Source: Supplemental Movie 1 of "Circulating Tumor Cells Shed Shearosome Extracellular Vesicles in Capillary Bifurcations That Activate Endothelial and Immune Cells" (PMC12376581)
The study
The authors drive patient circulating tumor cells, cancer cell lines and other cells through PDMS microchannels shaped like human capillary bifurcations, using physiological pressures (10–30 cm H2O for constricted bifurcations), and film how the cells behave. Channel width, branch angle, symmetry and daughter-channel size differ between device variants.

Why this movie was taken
It is part of the basic description of single-cell transit. It shows MDA-MB 231 human breast cancer cells in bifurcation variant UNA (unequal daughter channels, narrow, asymmetric). Constricted devices are 7 µm high. Imaging is brightfield only, so there is no fluorescent marker and grey levels do not report any molecule. It is a single view, not a set of panels; two bifurcations are visible, one above the other, each a parent channel dividing into two daughter channels. White arrows added by the authors point to regions of interest. No clock or scale bar is visible in the first and last frames, and the frame interval is not stated.

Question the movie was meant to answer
What happens to tumor cells, in shape and integrity, when they reach and pass through a capillary-sized bifurcation?

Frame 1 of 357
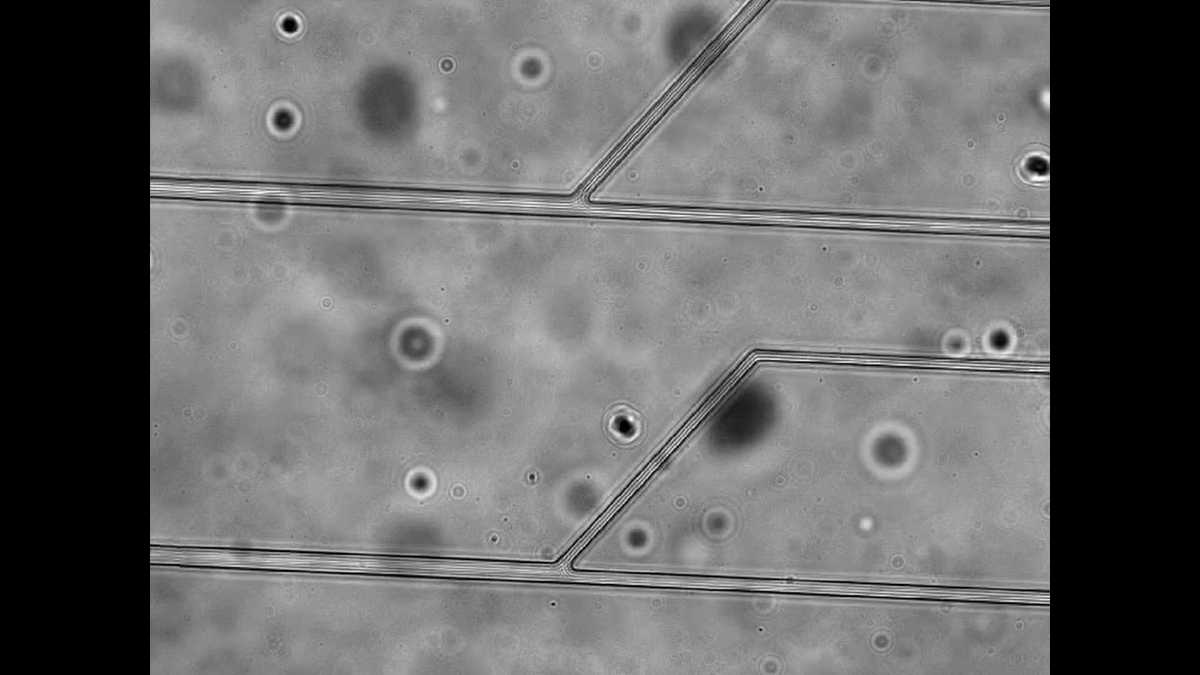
The system is a bare model of capillary branching, in which pressure drives suspended MDA-MB 231 cells from a parent channel into two unequal daughters. One daughter continues almost straight, while the other leaves obliquely, looks narrower, and later bends to run parallel. The PDMS walls have no endothelium, so the cell's own mechanics meet the geometry and pressure directly.

MDA-MB 231 cells are mesenchymal-like, and in suspension they are typically about 15 µm or more across, far larger than the 7 µm channel height. To enter, a cell must elongate: its actin cortex yields, its folded membrane is drawn out to supply extra surface, and its nucleus, usually the stiffest large part, deforms too. At the fork, a cell long enough to reach both mouths could be pulled into both daughters. It might then retract one extension and follow the other, lodge across the dividing wall, or tear if cortex and membrane fail. Flow in each daughter, and hence the pull on each arm, depends on that daughter's resistance and on whether a cell is plugging it.

For now both junctions are unoccupied: the wall lines run unbroken through parents, forks and visible daughters, with no cell body between them. The round objects outside the channels are not cells in transit.

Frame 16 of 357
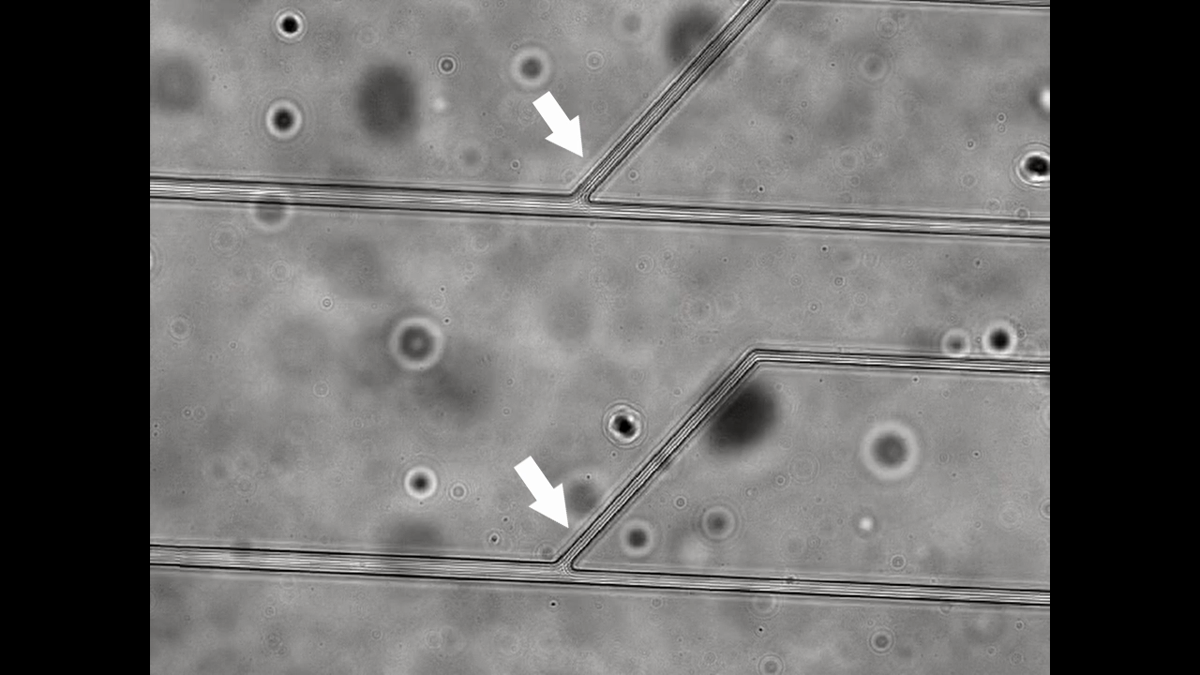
No tumor cell has reached either fork yet, so the system stays in its unplugged state: both parents and all visible daughters remain empty, their wall lines continuous and unchanged. The authors' arrows now mark the two bifurcations, the places where a cell must commit to one daughter or be stretched across both.

With nothing blocking them, the two daughters should share the flow in inverse proportion to their resistance, so the wider, straighter one probably carries more. The clear medium carries no visible tracer in these frames, so neither the flow nor its split can be confirmed here. The empty forks do give a clean baseline: no cell or fragment is lodged at either dividing wall, so material that appears there later will have arrived during the movie.

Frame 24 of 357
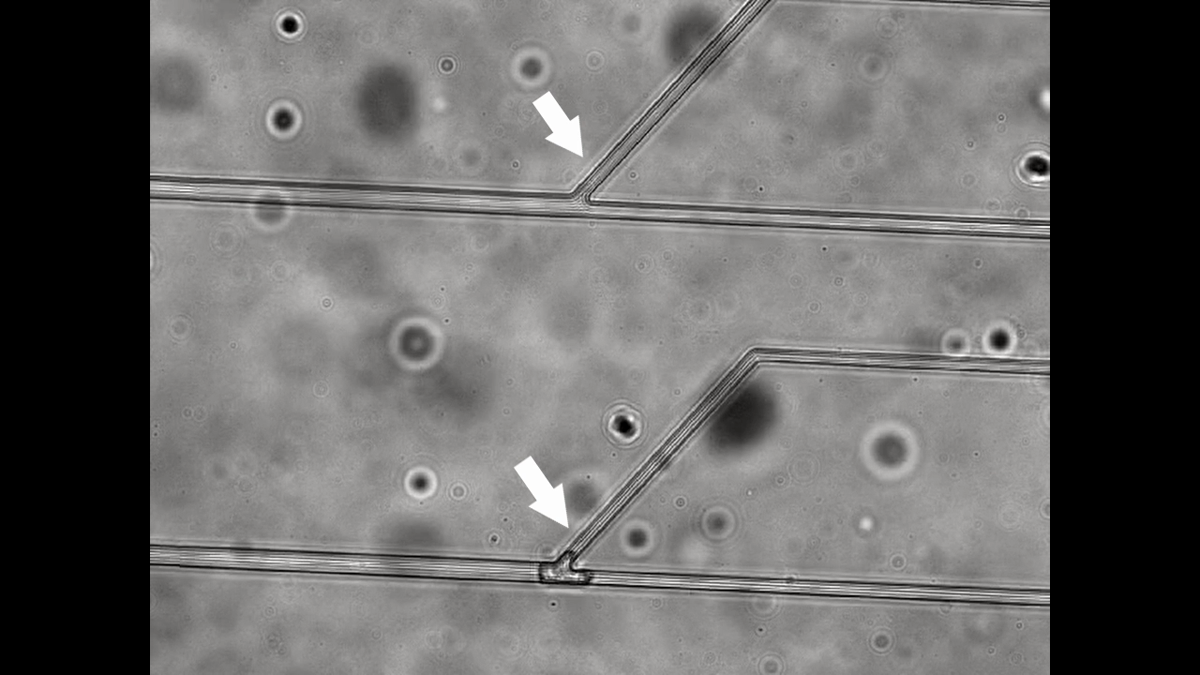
The first tumor cell has reached the lower fork and is now straddling it, pushed into both daughters at once. The fork was empty one frame earlier, so the cell crossed the visible parent channel in about one frame interval, which points to pressure-driven transport rather than crawling.

The cell's blunt rear fills the parent, while its front splits around the dividing wall into two short arms, one in the oblique daughter and one in the straight daughter. The arms are probably passive bulges, with cytoplasm and cortex squeezed into each mouth by the pressure drop across the plug. Neither arm clearly dominates yet, so the cell has not visibly committed to a route.

Its outline is continuous and no fragment has separated, so it looks intact at this resolution. The granular interior does not show where the nucleus lies, though its position could influence which arm wins. The upper fork remains empty.

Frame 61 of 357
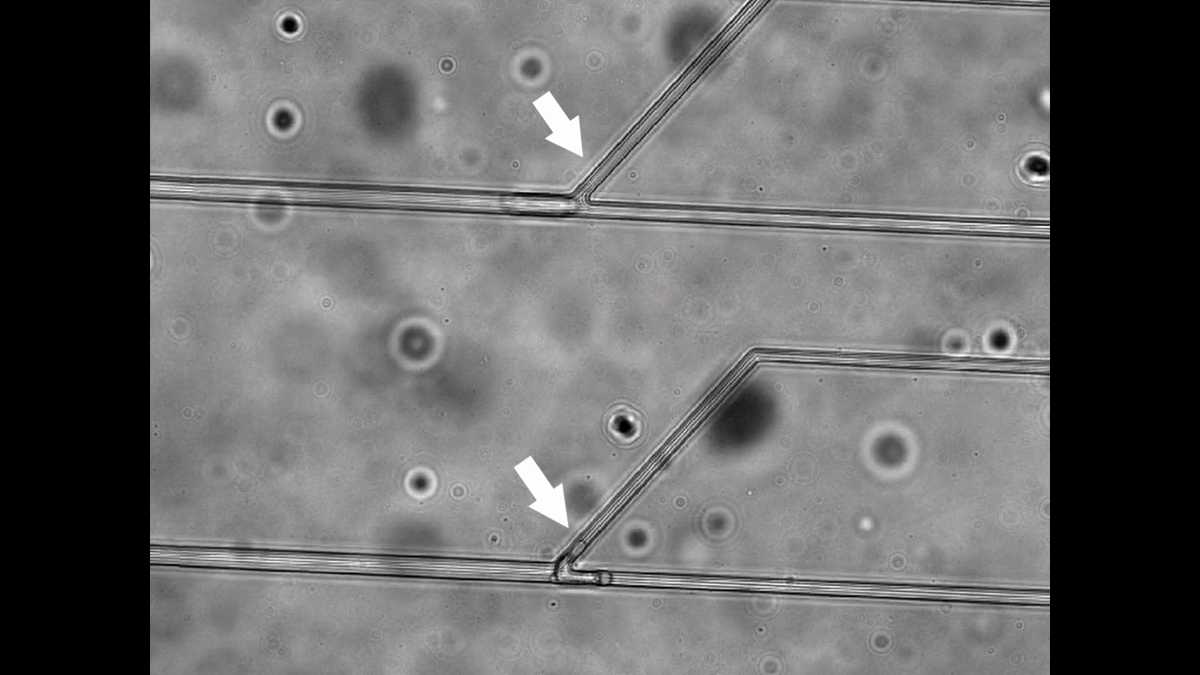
The straddling cell is being drawn deeper into both daughters and now hangs over the dividing wall as a bent, two-armed body. Its rear and straight arm moved mostly early, then crept. This fits a viscoelastic body whose cortex yields quickly, then resists, with the nucleus possibly slowing it further, and opposing pulls around the wall may also hold it.

The oblique arm behaves differently: it keeps lengthening, slightly faster at the end, and the new length is mostly a clear, rounded segment stretched out beyond a dark, tapering stretch of granular body. Such a waist would let a clear tip inflate while the main body stays behind, and it is the likely weak point if the arm tears. The straight arm also ends in a clear cap. These tips are probably blebs, where pressure pushes membrane away from the cortex, though organelle-poor cytoplasm could look similar. Both arms are still joined to the body.

A second cell has just reached the upper fork, already squeezed into a long plug in the parent. Its sudden appearance again indicates rapid, pressure-driven transport; its faint ends may be motion blur.

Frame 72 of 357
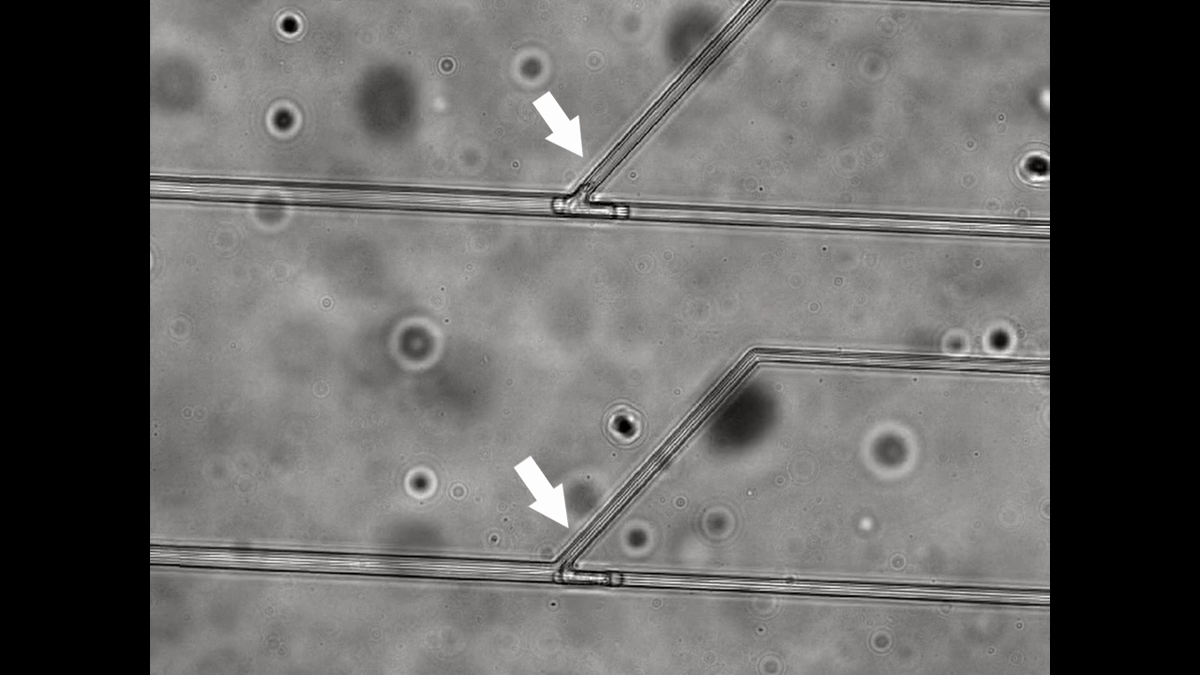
The first cell loses most of its oblique arm abruptly, and probably sheds the clear tip rather than reeling it in. Within one image step the long clear segment beyond the waist is gone and only a stub remains at the fork. The straight arm gains only about a quarter of the length that the oblique arm loses, the rear hardly moves, and the cell's visible area falls by roughly a tenth. Cytoplasm therefore seems to have left the cell. No free piece is caught in the oblique daughter, but flow could sweep one out of view between images, so a very fast retraction is not excluded. The stub then shortens as the straight arm creeps on. The straight route probably wins because entry and flow resistance are lower there; in similar devices most single cells of this line take the larger daughter [PMC13197843].

The second cell split across the upper fork almost at once, then nearly stalled, with only slight forward creep. This repeats the first cell's fast entry and slow phase, supporting a viscoelastic response. Its straight arm is already longer, but the oblique arm persists. Clear caps also mark the rear of this cell, facing the higher pressure, which makes displaced, organelle-poor cytoplasm a stronger alternative to blebbing.

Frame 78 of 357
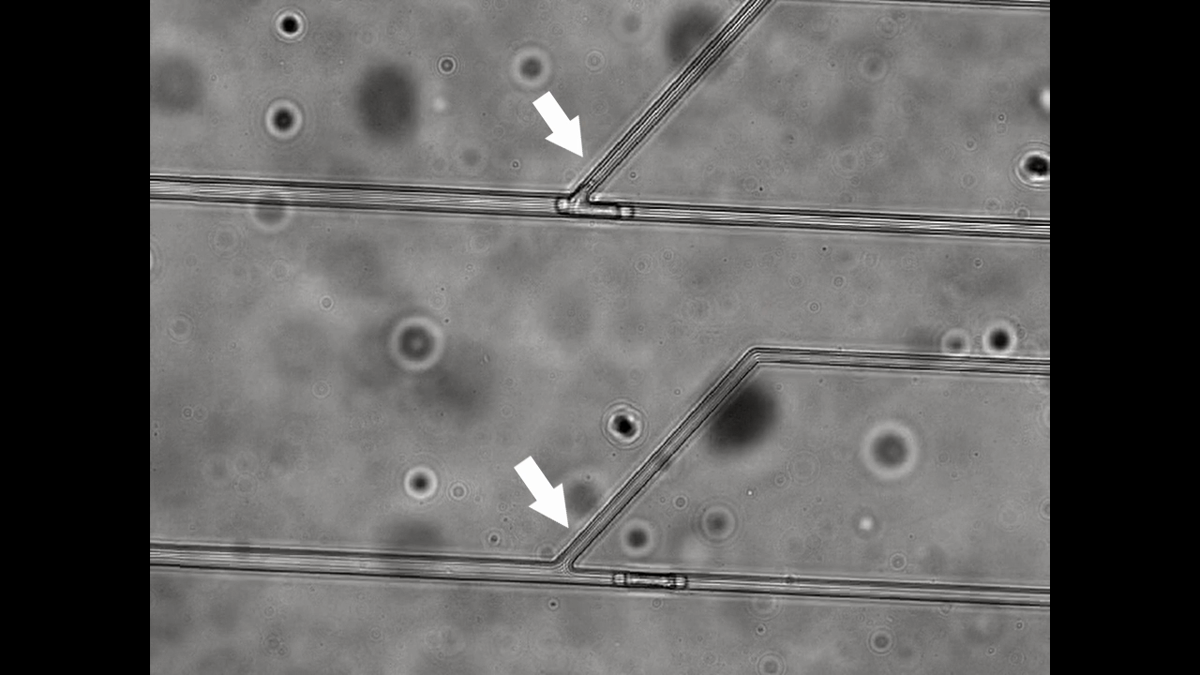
The first cell has completed its passage and now travels as one plug in the straight daughter. Its last oblique stub vanishes in a single image step, and in that step the rear leaves the parent and comes to lie at the daughter's mouth; one step later the cell has slid about half its length further. Loss of the stub therefore freed it from the dividing wall and movement followed directly, with no resolved pause. The first slide is modest, perhaps because the body is still fitting the channel or because the reopened oblique daughter lets medium bypass it and lowers the pressure across it.

The cell keeps its elongated form, with clear caps at both ends and a granular middle. The body that passes on is continuous, but it probably lacks the clear tip lost from the oblique arm. An empty oblique daughter does not argue against shedding, because moving medium would clear a small piece quickly.

The second cell still straddles its fork, creeping slightly into the straight daughter, while its oblique arm has edged deeper rather than withdrawn.

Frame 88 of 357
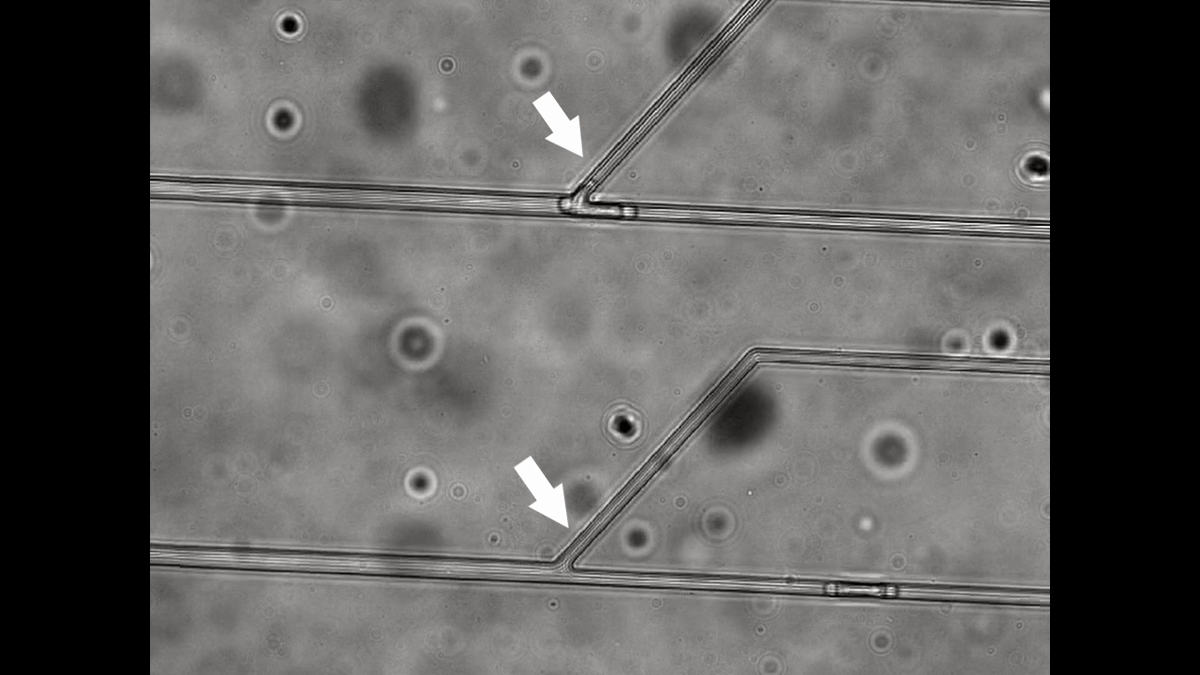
The first tumor cell is now sliding freely down the straight daughter as a single plug, about three cell lengths past the fork. Its length, clear caps and granular middle hardly change, so pressure is moving the whole body without reshaping it further. The channel walls still enforce this form, so its elasticity or lasting deformation cannot be judged yet.

The cell advances by about 0.8 of its length and then by about 1.7, more than the half length of its first slide, suggesting it gains speed. Wall friction may fall as a thin film of medium separates cell from wall, or the cell may be settling into a shape that fits. Images refresh unevenly, with identical exposures between jumps, so these steps are not true speeds. No fragment trails it.

The second cell still hangs across its fork, at most creeping slightly into the straight daughter, with its oblique arm holding. Near-balanced pulls around the wall, or a slowly yielding nucleus, could explain the delay.

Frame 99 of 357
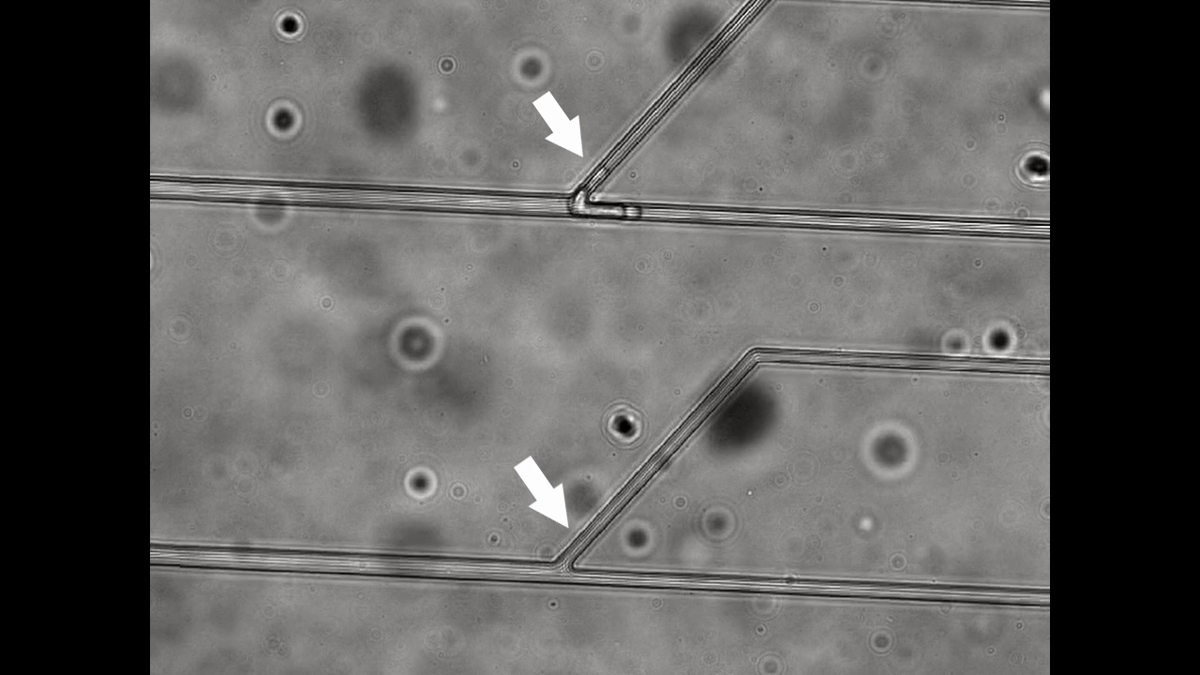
The second tumor cell, caught across the upper fork, suddenly drives a long clear protrusion into the narrower oblique daughter. After a long hold, this arm's reach grows by nearly half in one image step, while the straight arm barely advances. In the same step the rear moves up to the dividing wall and loses its distinct clear cap. Cytoplasm pressed out of the rear was therefore probably squeezed through the waist of the oblique arm into its clear tip. The granular body ends at the fork and does not follow, so the arm now carries a clear segment joined to the body, at best, through a narrow neck. That favors pinching off, although separation cannot be seen yet.

The first cell has left the visible straight daughter as a single plug. It keeps its shape until its last appearance and is gone at the next change of image, having covered at least about 2.7 cell lengths. Coming after steps of about 0.8 and 1.7, this supports acceleration as friction falls. The lower fork is open again, with no material left behind.

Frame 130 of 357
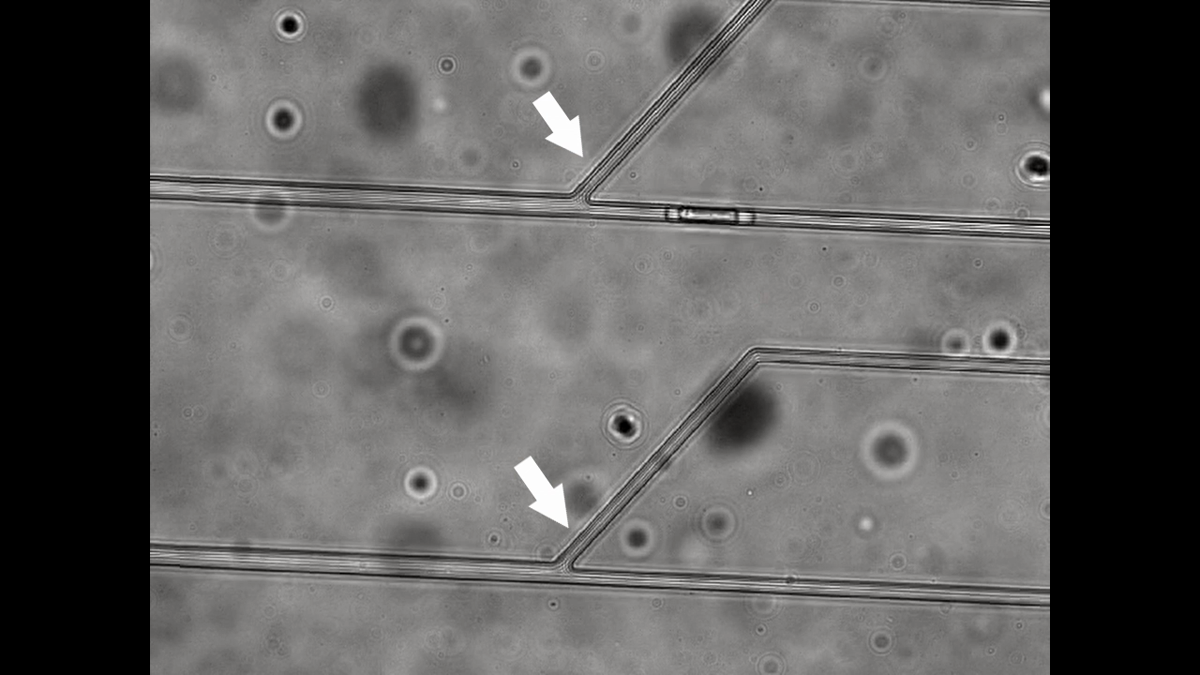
The second tumor cell loses the clear end of its oblique arm, probably by shedding it, and then leaves through the straight daughter. One image step after the protrusion surged, a clear segment about a quarter as long as the later plug is gone and the arm ends back near the fork. Rear and straight tip move forward together by only a few percent of the cell's length, and the cell's visible area falls by about a tenth, so the missing cytoplasm was not returned to the body in any visible amount. No free piece is caught in the oblique daughter. It could have been swept away between images; a fast retraction with hidden thickening of the body is less likely but not excluded.

The remaining stub shortens, then pulls off the dividing wall. The rear enters the straight daughter and the cell moves off at about half a cell length per step. A rounded clear cap reappears at the rear as the stub disappears, perhaps from cytoplasm returned by the stub; a bleb remains possible.

The cell then slides at nearly constant length, with granular middle and two clear caps, suggesting that the costly deformation is over. Both forks are open.

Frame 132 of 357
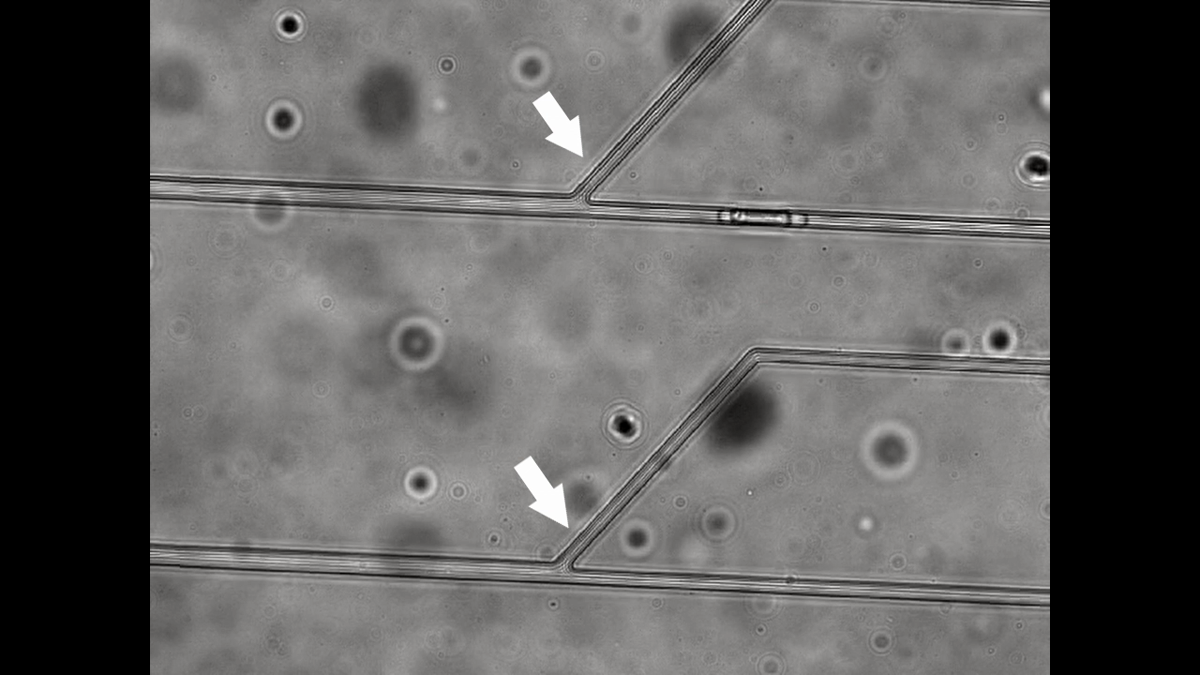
The second tumor cell keeps sliding down the straight daughter as an intact plug, advancing a little over half a cell length. That is similar to or slightly more than its recent steps, so it does not yet show the clear acceleration seen in the first cell.

Its total length, granular middle and two clear caps are essentially unchanged. The pressure is therefore moving the whole body rather than stretching it, probably against modest drag from the walls or from a thin film of medium. The stable caps suggest that cytoplasm and cortex have reached a near-steady arrangement under confinement. If the caps are blebs, they are neither visibly growing nor retracting over this short interval.

No fragment trails the cell, and both forks remain open. Whether it could round up again cannot be judged while the channel walls still hold its shape.

